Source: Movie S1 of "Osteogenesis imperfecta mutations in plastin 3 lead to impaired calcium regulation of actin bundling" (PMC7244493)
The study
Plastin 3 (PLS3) is a protein that bundles actin filaments; calcium was already known to inhibit its bundling in vitro. The authors compare normal PLS3 with mutant forms found in patients with osteogenesis imperfecta, in the test tube and in cells.

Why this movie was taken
To follow PLS3 in living cells before and after calcium is removed. The cells are Xenopus laevis XTC fibroblasts, spreading on poly-D-lysine coated glass and imaged by TIRF microscopy, which shows the part of the cell close to the glass. Three rows, one PLS3 form each: wild type (top), N446S (middle), A368D (bottom). Columns: mEmerald-PLS3 (green), mCardinal-paxillin, a focal adhesion marker (magenta), and the merge. EGTA (5 mM), which chelates calcium, is added to the medium at time 0; the label "EGTA" marks frames after addition. Images every 30 s, printed clock from -5.0 to 40.0 min. Scale bar 5 µm.

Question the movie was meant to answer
Does the distribution of PLS3 in the cell change when calcium is chelated, and does this differ between the three forms?

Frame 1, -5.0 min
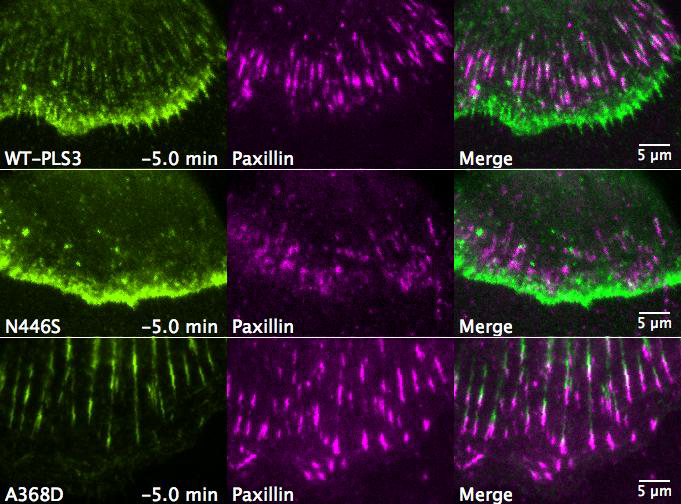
These fibroblasts spread by polymerising branched actin at the leading edge, and behind it they anchor radial actin bundles to the glass through focal adhesions, where paxillin is a scaffold. PLS3 crosslinks neighbouring filaments with two actin-binding domains, and its N-terminal EF-hands let calcium weaken that bundling in vitro. EGTA will bind calcium in the medium, so any fall inside the cell should be secondary, through reduced entry and store depletion. The test is whether relieving calcium inhibition moves PLS3 between actin networks.

Before EGTA, the three forms already occupy different networks. Wild-type PLS3 is concentrated in the lamellipodium and its short microspikes, with weaker radial streaks reaching back among the paxillin-marked adhesions, so it serves both networks. N446S is packed into a narrow band at the edge and is nearly absent from radial bundles; its cell also has smaller, fainter adhesions, though one cell cannot tie that to the mutation. A368D does the opposite: it lines long radial bundles, probably stress fibres, many of which end at or overlap adhesions, and barely marks the edge. The mutations may therefore alter calcium sensitivity or the kind of actin array PLS3 prefers, which chelation should help separate.

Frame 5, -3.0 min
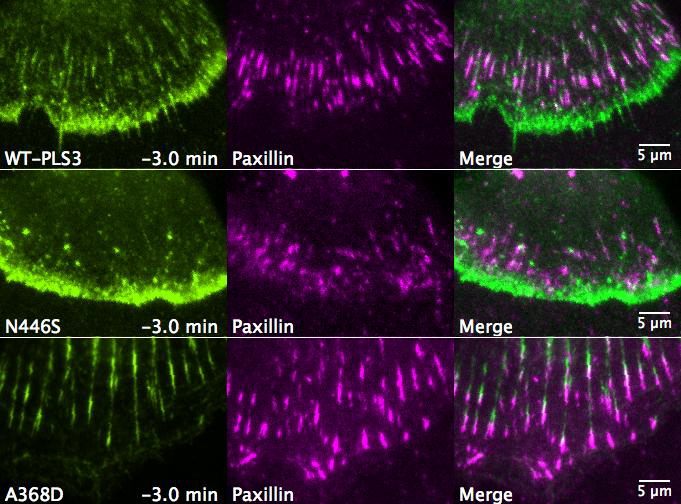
Still before EGTA, the wild-type cell is remodelling its lamellipodium while its adhesions hold. The edge first draws back between the microspikes, so the PLS3-rich spikes stand out. It then protrudes again within about a minute into a smoother, broader band, mostly along the right flank. Elsewhere the edge collapses into a notch, and streaks of PLS3 converge beside it into a pointed corner that ends as a thin spike. This is probably a bundle left as the membrane withdrew, though an extending filopodium is possible. Such cycles usually reflect a shifting balance between actin polymerisation and retrograde flow, with PLS3 binding whatever filaments are present.

N446S stays in its edge band, which only undulates slightly. A368D stays on nearly motionless radial bundles, with faint filaments near the margin. Paxillin barely moves in any cell, so the anchoring system is steadier than the edge. After chelation, a brief notch or burst of spikes in wild type would not count as a calcium response; a sustained shift between networks would.

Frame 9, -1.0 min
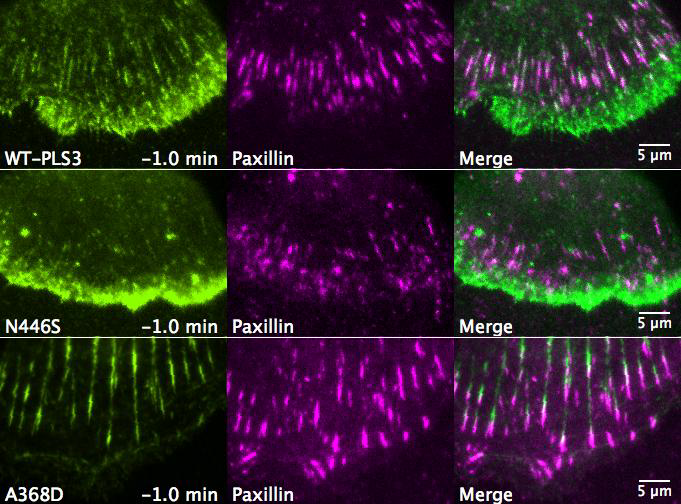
Wild-type PLS3 keeps following a lamellipodium that is being rebuilt, still without EGTA, and is already gaining on adhesions. The pointed spike beside the notch shortens within 30 s and is gone by about -2 min, so it was short-lived, although that does not tell a retraction fibre from a filopodium. The PLS3 band then deepens, most clearly along the right flank, and becomes ribbed and ragged, with small spikes converging at its rim; actin assembly is probably outpacing disassembly there. Left of the notch, the band thins and withdraws, so neighbouring stretches of edge are controlled locally. Over the paxillin-marked adhesions, PLS3 above its surroundings has risen by about half since -5 min while paxillin itself is unchanged. Loading of these bundles is therefore not at steady state before chelation, probably because the cell is still spreading, though a drift in TIRF illumination is not excluded.

N446S stays at the edge as its band goes from gently wavy to scalloped, with a blunt lobe pushing out. Several inner PLS3 spots fade while two persist; their identity is unclear. A368D remains on fixed radial bundles that are already 10-20% brighter than at the start, and a thin line behind the margin sharpens, perhaps a transverse arc or small ruffle. Adhesions largely hold in all three cells. Neither a broader wild-type band nor a gain on bundles can by itself be credited to calcium removal.

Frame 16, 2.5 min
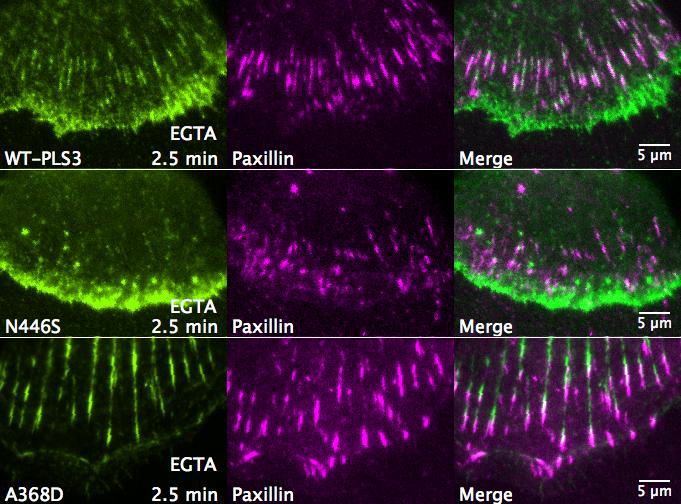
In the first 2.5 min after EGTA, none of the three PLS3 forms has clearly moved between actin networks. Wild-type PLS3 still follows lamellipodial turnover. As EGTA arrives the edge is drawn back around small spikes, and a second indentation, opened between two lobes just before addition, is at its deepest at 0-0.5 min. It fills by about 1.5 min and the old notch largely closes, leaving a more continuous but thinner PLS3 band along the front, while the right flank stays ribbed with microspikes. Averaged along the margin, the band is as bright as before EGTA, and PLS3 on the adhesions has stopped its earlier rise, so chelation has had no prompt effect on either pool.

N446S stays at the edge as the notch beside its lobe closes and the contour smooths. A368D keeps its radial bundles, which go on brightening at the pace set before EGTA, with no step at addition. Its marginal line sharpens into curved segments meeting near an adhesion cluster. This fits actin arcs under tension between anchored points, although the sharpening also began before EGTA. Paxillin largely holds, so the adhesions have not collapsed. Intracellular calcium may not yet have fallen much, as EGTA acts from outside.

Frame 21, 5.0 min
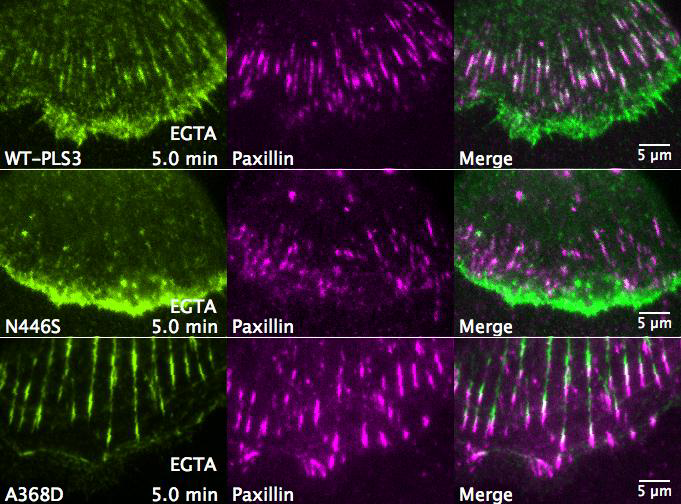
Wild-type PLS3 still follows a cycling lamellipodium, but the edge pool now begins to shrink. Beside the old notch, a blunt, PLS3-filled lobe pushes out within a minute, probably a local burst of actin assembly. It then turns ragged and spiky as a gap opens next to it and largely refills by 5 min. Along the right flank, the deep PLS3 band thins to a looser rim with protruding microspikes, and averaged along the margin PLS3 is about a tenth below its pre-EGTA level. The radial streaks on paxillin-marked adhesions look slightly more distinct. That is the direction expected if chelation favours bundling on adhesion-linked actin, but the streaks were already gaining before EGTA, the change is small and the edge band persists.

N446S stays at the edge, which forms a blunt point. A faint inner streak stands out around 4 min and fades by 5 min, so no lasting transfer inward is visible. A368D keeps its radial bundles, which continue to brighten without any change of pace; the faint signal ahead of its marginal arcs disappears, perhaps as a thin protrusion withdraws. Adhesions persist in all three cells, although some front paxillin in N446S dims.

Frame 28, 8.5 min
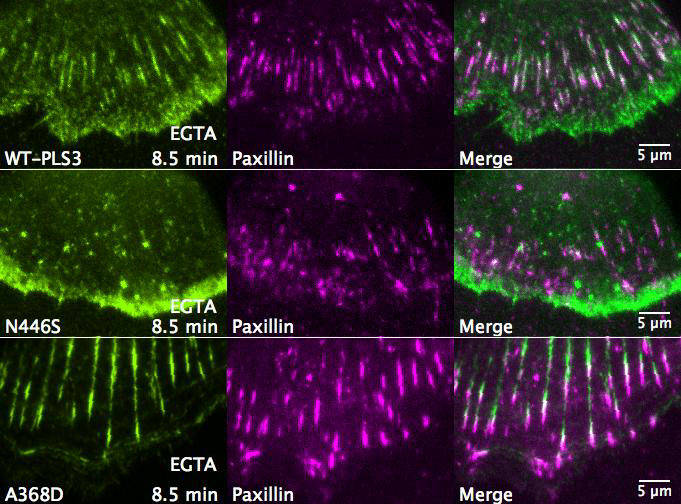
Wild-type PLS3 now seems to be shifting its balance inward, though the lamellipodium still holds a good share. Its dense edge band loosens into a broader, grainier zone over these 3.5 min, while radial streaks become longer and more continuous along paxillin-marked adhesions. Less calcium inhibition could stabilise PLS3 on adhesion-linked actin, but a weakening lamellipodium would also shift the ratio. The notch reopens beside a spike that fades within about a minute. Discrete paxillin spots also gather under the front lobe, probably young adhesions, so anchoring continues.

N446S remains at the edge. Its inner PLS3 spots multiply from about 6 min; some clusters fade within a minute or two, suggesting transient actin patches, perhaps endocytic as with yeast fimbrin. The inner streak I called faded recurs near an adhesion from 5.5 min, then weakens to mostly a spot, so it is no lasting radial network.

A368D keeps its bundles, while its marginal arcs become doubled in places, suggesting renewed arc assembly.

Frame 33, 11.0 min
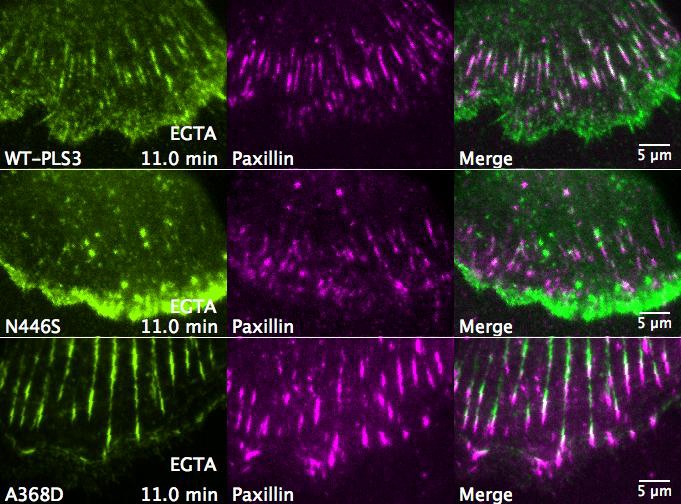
Wild-type PLS3 continues to lose its continuous lamellipodial band without a matching gain on radial bundles. From about 9.5 min the front edge withdraws between two lobes, leaving a scalloped margin, and a spike re-forms beside the old notch. Streaks on the paxillin-marked adhesions persist but do not clearly brighten, so the inward shift I suggested may so far owe more to a weakening edge than to recruitment. Under the front lobe, paxillin spots persist and some look more elongated and radial, consistent with young adhesions maturing under tension.

N446S becomes more uneven but stays at the edge. A narrow cleft splits its blunt lobe by 9-9.5 min, then largely fills as the lobe widens into a deeper, ribbed band, while the neighbouring edge thins. Local actin assembly probably differs along the front. Its inner spots become brighter and more clustered from about 10 min, still without forming radial bundles.

A368D keeps adding to its bundles, which are now roughly half again as bright as at the start. They brightened fastest before and just after EGTA and are now slowing, so this is not a step caused by chelation. Its marginal arcs remain faint and two-stranded in places, while the ends anchored at peripheral adhesions brighten, probably because PLS3 accumulates where the filaments are most tightly bundled.

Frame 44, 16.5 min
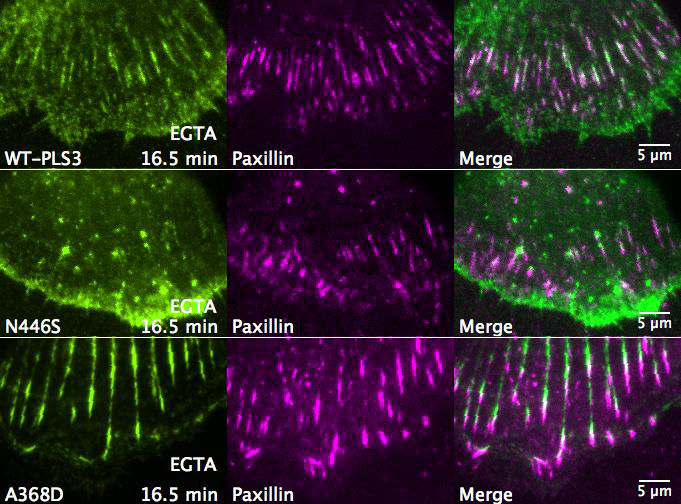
Wild-type PLS3 is losing its share in the lamellipodium more persistently. Its front edge still cycles: two lobes separate by about 14 min, and the gap refills by 16.5 min. The rebuilt margin, however, carries a thinner, dimmer PLS3 rim with protruding microspikes, and the edge as a whole holds nearly 40% less PLS3 signal than before EGTA. Radial streaks stay aligned with paxillin and some look more continuous, but PLS3 on the adhesions has levelled off, so what changes now is the edge. Weaker edge assembly, or weaker PLS3 binding to branched actin, explains this interval better than further recruitment to bundles. Front-lobe adhesions remain elongated, so anchoring continues.

N446S also changes its edge: the cleft heals into a smooth band by 12 min, which then thins along the left flank and becomes concentrated in one dense lobe. A spike there appears and fades. Behind the thinned edge, paxillin gathers into fewer, more distinct adhesions, probably by maturation. N446S still forms mainly inner spots, some beside adhesions, with only faint streaks rather than a strong radial network.

A368D continues a slow brightening of its bundles. The middle of its left marginal arc fades and splays, while the ends at the adhesions strengthen, so PLS3 there is probably concentrating on the anchored parts. None of this marks a distinct response to chelation.

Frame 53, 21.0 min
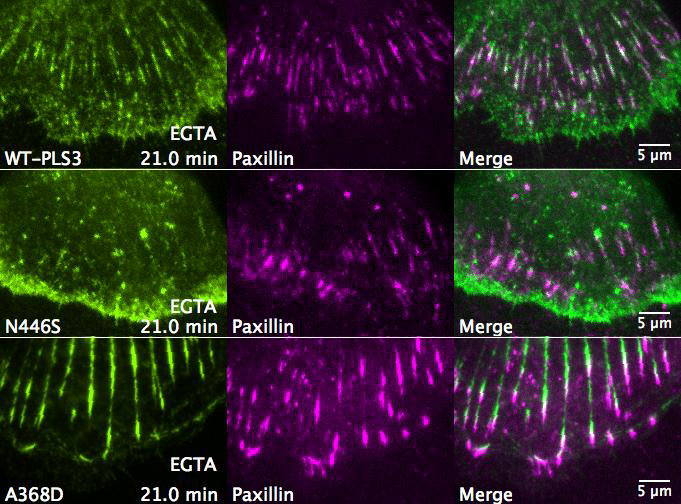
Wild-type PLS3 now sits more evenly between the two networks, but the lamellipodium can still recruit it. The front fills out and loses most of its larger spikes by about 19 min, then becomes finely bristled with a dim rim, while a broad PLS3-rich zone rebuilds along the right flank by 21 min. This local recovery only offsets further loss on the left, so the edge overall stays at about two-thirds of its pre-EGTA signal. Radial streaks reach farther inward from paxillin-marked adhesions as thin, continuous lines, although PLS3 over the adhesions themselves does not increase. That suggests PLS3 is extending along the bundles rather than loading their anchored ends, which stronger crosslinking at lower calcium could produce.

N446S redistributes along the edge rather than away from it: its dense lobe flattens as the left-flank band thickens. Several inner spots disperse, so they remain dynamic. A thin line running inward from an adhesion is clearest around 19-20 min, then weakens, so N446S can occupy a radial bundle but not strongly. Left-side adhesions look fewer and more compact, consistent with continued maturation.

A368D bundles and its right marginal arc keep brightening gradually, a continuation of the trend that preceded EGTA.

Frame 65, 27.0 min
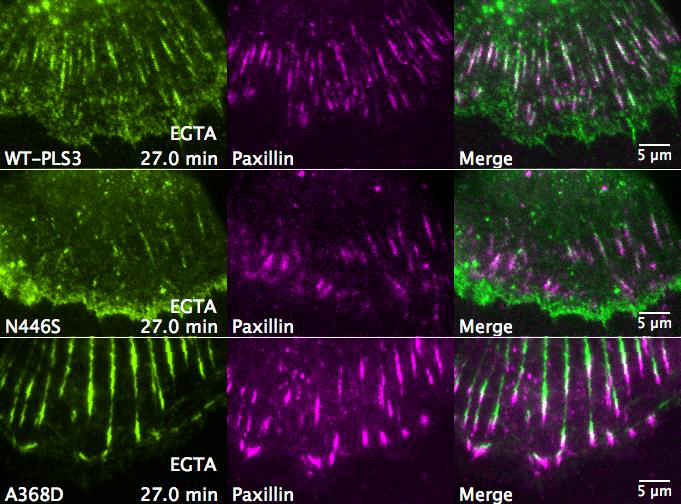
Wild-type PLS3 is tilting further toward adhesion-linked actin as its lamellipodium weakens. The PLS3-rich zone rebuilt along the right flank thins again within a couple of minutes, and the front withdraws into scallops. By 24 min two long PLS3 spikes project from it, and one still stands out at 27 min. They are probably bundles left by the withdrawing membrane, though filopodia remain possible. Radial streaks are now about a fifth brighter and extend farther inward, better evidence of recruitment than edge loss alone, although the surrounding cytoplasm also brightens somewhat. PLS3 patches appear deeper in the cell from about 22.5-23 min and persist; they could be new actin foci or membrane coming closer to the glass.

N446S now loses PLS3 from its edge: the band dims by about a quarter between 22 and 24 min and is about a third dimmer by 27 min, as it becomes scalloped and thickens only on the left. At the same time several thin radial lines recur along right-side adhesions from about 24 min, while its larger inner cluster disperses. This is more than the single weak bundle noted earlier, and it is the first sign of N446S shifting from edge to bundles, though the edge still holds most of it.

A368D keeps its bundles and adhesions; the long brightening of the bundles is levelling off, with no clear chelation response.

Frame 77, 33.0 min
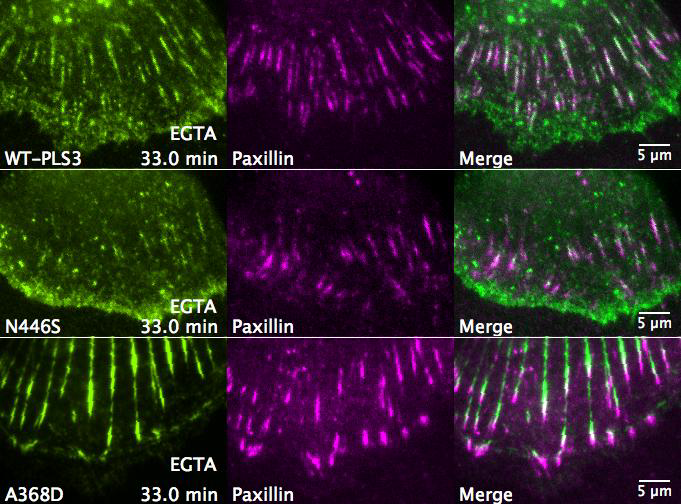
Wild-type PLS3 now stays on adhesion-linked bundles through another full cycle of edge protrusion, so its inward shift looks sustained. The two long spikes are lost as the front fills out by 29 min, flattens at 30 min, then pushes out a lobe on its left side. This new lamellipodium holds grainy, dispersed PLS3 with only a weak rim, so the edge still assembles actin but no longer concentrates PLS3 as it did before EGTA. Beneath it, scattered paxillin spots give way to fewer, longer radial adhesions, several overlapping PLS3 streaks. Maturing adhesions probably template bundles that PLS3 can crosslink, so adhesion growth as well as lower calcium may drive the gain.

N446S keeps its edge band, which thins on the left and concentrates in a right-of-centre lobe by 32 min before loosening slightly. Its radial lines recur but remain faint.

A368D stays on its bundles; its marginal arcs become more continuous between peripheral adhesions, probably renewed arc assembly rather than a calcium response.

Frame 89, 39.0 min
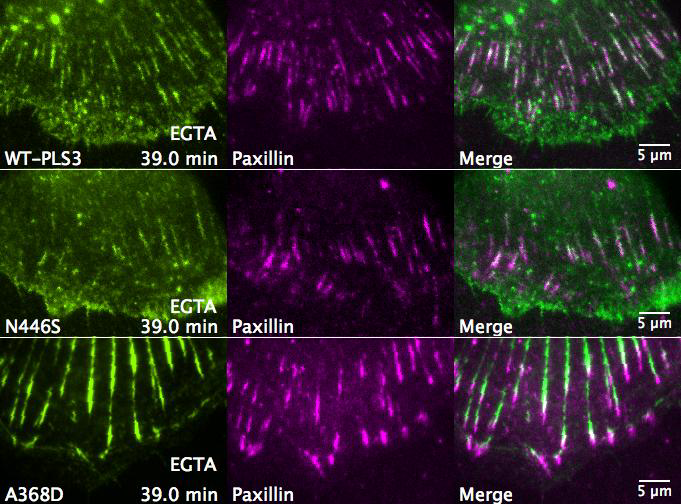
Wild-type PLS3 still runs through lamellipodial cycles without restoring the dense edge band, but its hold on the bundles now slackens. The front withdraws into ragged spikes by 35-36 min, then refills into a smooth, rounded lobe by 39 min that again holds scattered PLS3 puncta and only a weak rim. From about 36 min PLS3 over the adhesions falls by about a fifth although paxillin stays steady, so the bundles shed PLS3 without the adhesions collapsing. The edge does not brighten in return, so PLS3 may be passing into the puncta and the soluble pool; bleaching could contribute.

N446S loses PLS3 from part of its edge. Its band thickens on the left and centre by 35 min, then breaks up and thins there by 39 min, leaving small spikes, while a dense lobe builds at the far right. Radial lines along adhesions are more numerous and distinct from about 36 min, suggesting a late, partial gain on bundles. The right-hand lobe shows that N446S still strongly favours newly assembled edge actin.

A368D remains on its bundles, whose brightness has levelled off. Faint PLS3 fans out ahead of the marginal apex from about 34 min, and by 37.5 min a paxillin-marked adhesion there has lengthened outward, so this quiet cell is still making a small protrusion. It shows no distinct response to chelation; one cell cannot tell insensitivity from already full bundle binding.

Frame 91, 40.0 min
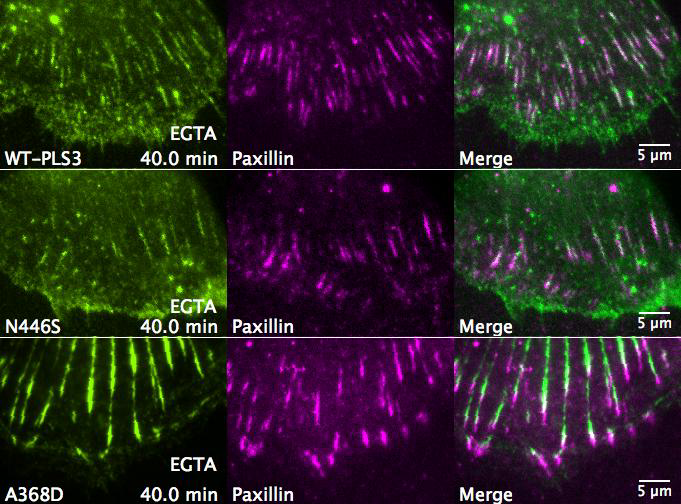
Wild-type PLS3 ends the movie depleted at the edge and partly withdrawn from the bundles. Over this last minute the rounded lobe loses its bright puncta and its rim grows dimmer and finely bristled, probably as edge assembly slackens again. Radial streaks stay aligned with steady paxillin, but they hold less PLS3 than they did between about 10 and 35 min, roughly what they held when EGTA was added.

N446S does not rebuild its edge. A thin rim smooths out along the centre, but the left flank draws back to a pointed corner and carries almost no dense band, so its edge signal ends at its lowest. Most of the remaining dense PLS3 is in the far right lobe. Radial lines persist along adhesions, and inner spots brighten, some beside that lobe. A368D and its adhesions do not visibly change.

Overall, after chelation wild type lost much of its edge PLS3, while its gain on bundles began before EGTA and partly reversed at the end. N446S lost edge PLS3 later and gained bundles weakly, and A368D stayed bundle-bound, brightening on a course that also began before EGTA. The opposite network preferences of the mutants are clear; a calcium effect on wild type is plausible, but spreading and adhesion maturation could contribute, with one cell per form and no untreated control.

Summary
PLS3 crosslinks actin both in the lamellipodium, where branched filaments push the membrane, and in radial bundles anchored at paxillin-marked adhesions. At -5 min, wild type was concentrated at the edge with weak radial streaks, N446S almost entirely at the edge, and A368D on bundles. The baseline was not steady: by 0 min PLS3 on wild-type adhesions had risen by more than half and A368D bundles by 15-20%.

After EGTA, the wild-type edge kept its PLS3 for about 3 min, then lost it while still cycling: about a quarter by 10 min and just over 40% by 27 min, with no later recovery of the dense band. PLS3 on adhesions rose a little further until about 10 min, held, and fell back from 36 min; the streaks also reached farther inward by 21-28 min. N446S kept its dense edge until about 22 min, then lost a third of it by 27 min and nearly half by 40 min (a minimum, as the band was partly saturated early), while faint radial lines recurred from about 24 min. A368D never moved to the edge. Its bundles became about 70-90% brighter, without clearly widening, on a smooth course with no step at EGTA. Adhesions persisted as a population, some apparently maturing, and the wild-type and N446S fronts advanced by about 2 µm.

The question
Partly. Wild-type PLS3 changes distribution after chelation, chiefly by losing the edge band (compare 0, 11 and 27 min). Its gain on adhesion-linked bundles is real but began before EGTA and had partly reversed by 40 min. N446S keeps its edge preference far longer, then loses edge signal and gains faint radial lines (21, 27 and 40 min). A368D stays on bundles throughout and shows no distinct response. The forms therefore differ, and early edge loss in wild type fits calcium limiting its bundling. The movie does not prove that cause: intracellular calcium was not measured, and there is one cell per form and no untreated control. Continued spreading, adhesion maturation or bleaching could contribute. So could acidification, since EGTA releases protons as it binds calcium, and in the same cell line low intracellular pH moves plastins to adhesions and stress fibres (PMC12309418). Starting differences are clearer than differences in response.

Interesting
1. The wild-type lamellipodium still refills late (29 and 39 min) without restoring its dense PLS3 band. In endothelial cells this protein is enriched in active protrusions and makes them wider and longer (PMC7511357), so protrusion here may rely on other crosslinkers or on the PLS3 that remains. The uncoupling is fairly clear; its cause is not. Test: image PLS3 with an actin probe, then deplete PLS3 and measure protrusion.

2. N446S inner spots multiply from about 6 min. Most last a minute or less, which could suit endocytic actin patches (about 20 s in fission yeast, PMC6977972), but some bright ones beside adhesions persist for ten minutes or more, too long for single patches. There may be two kinds of structure, including actin foci at adhesions, aggregates or vesicles. Confidence in the identity is low. Test: image actin, clathrin and Arp2/3 at short intervals, and block Arp2/3.

3. A368D brightens its bundles before and after EGTA, fastest early. This may be continued PLS3 loading as tension rises, or a drift in illumination. Its preference is striking because wild-type PLS3 is kept off myosin-rich stress fibres in endothelial cells (PMC7511357), and in fission yeast alpha-actinin and tropomyosin together exclude fimbrin (PMC6557641). A368D may bind tightly enough to resist such competition. I am sure of the trend, not the mechanism. Test: measure A368D exchange by photobleaching, image alpha-actinin and myosin II, and compare EGTA with mock addition while measuring intracellular calcium and pH.

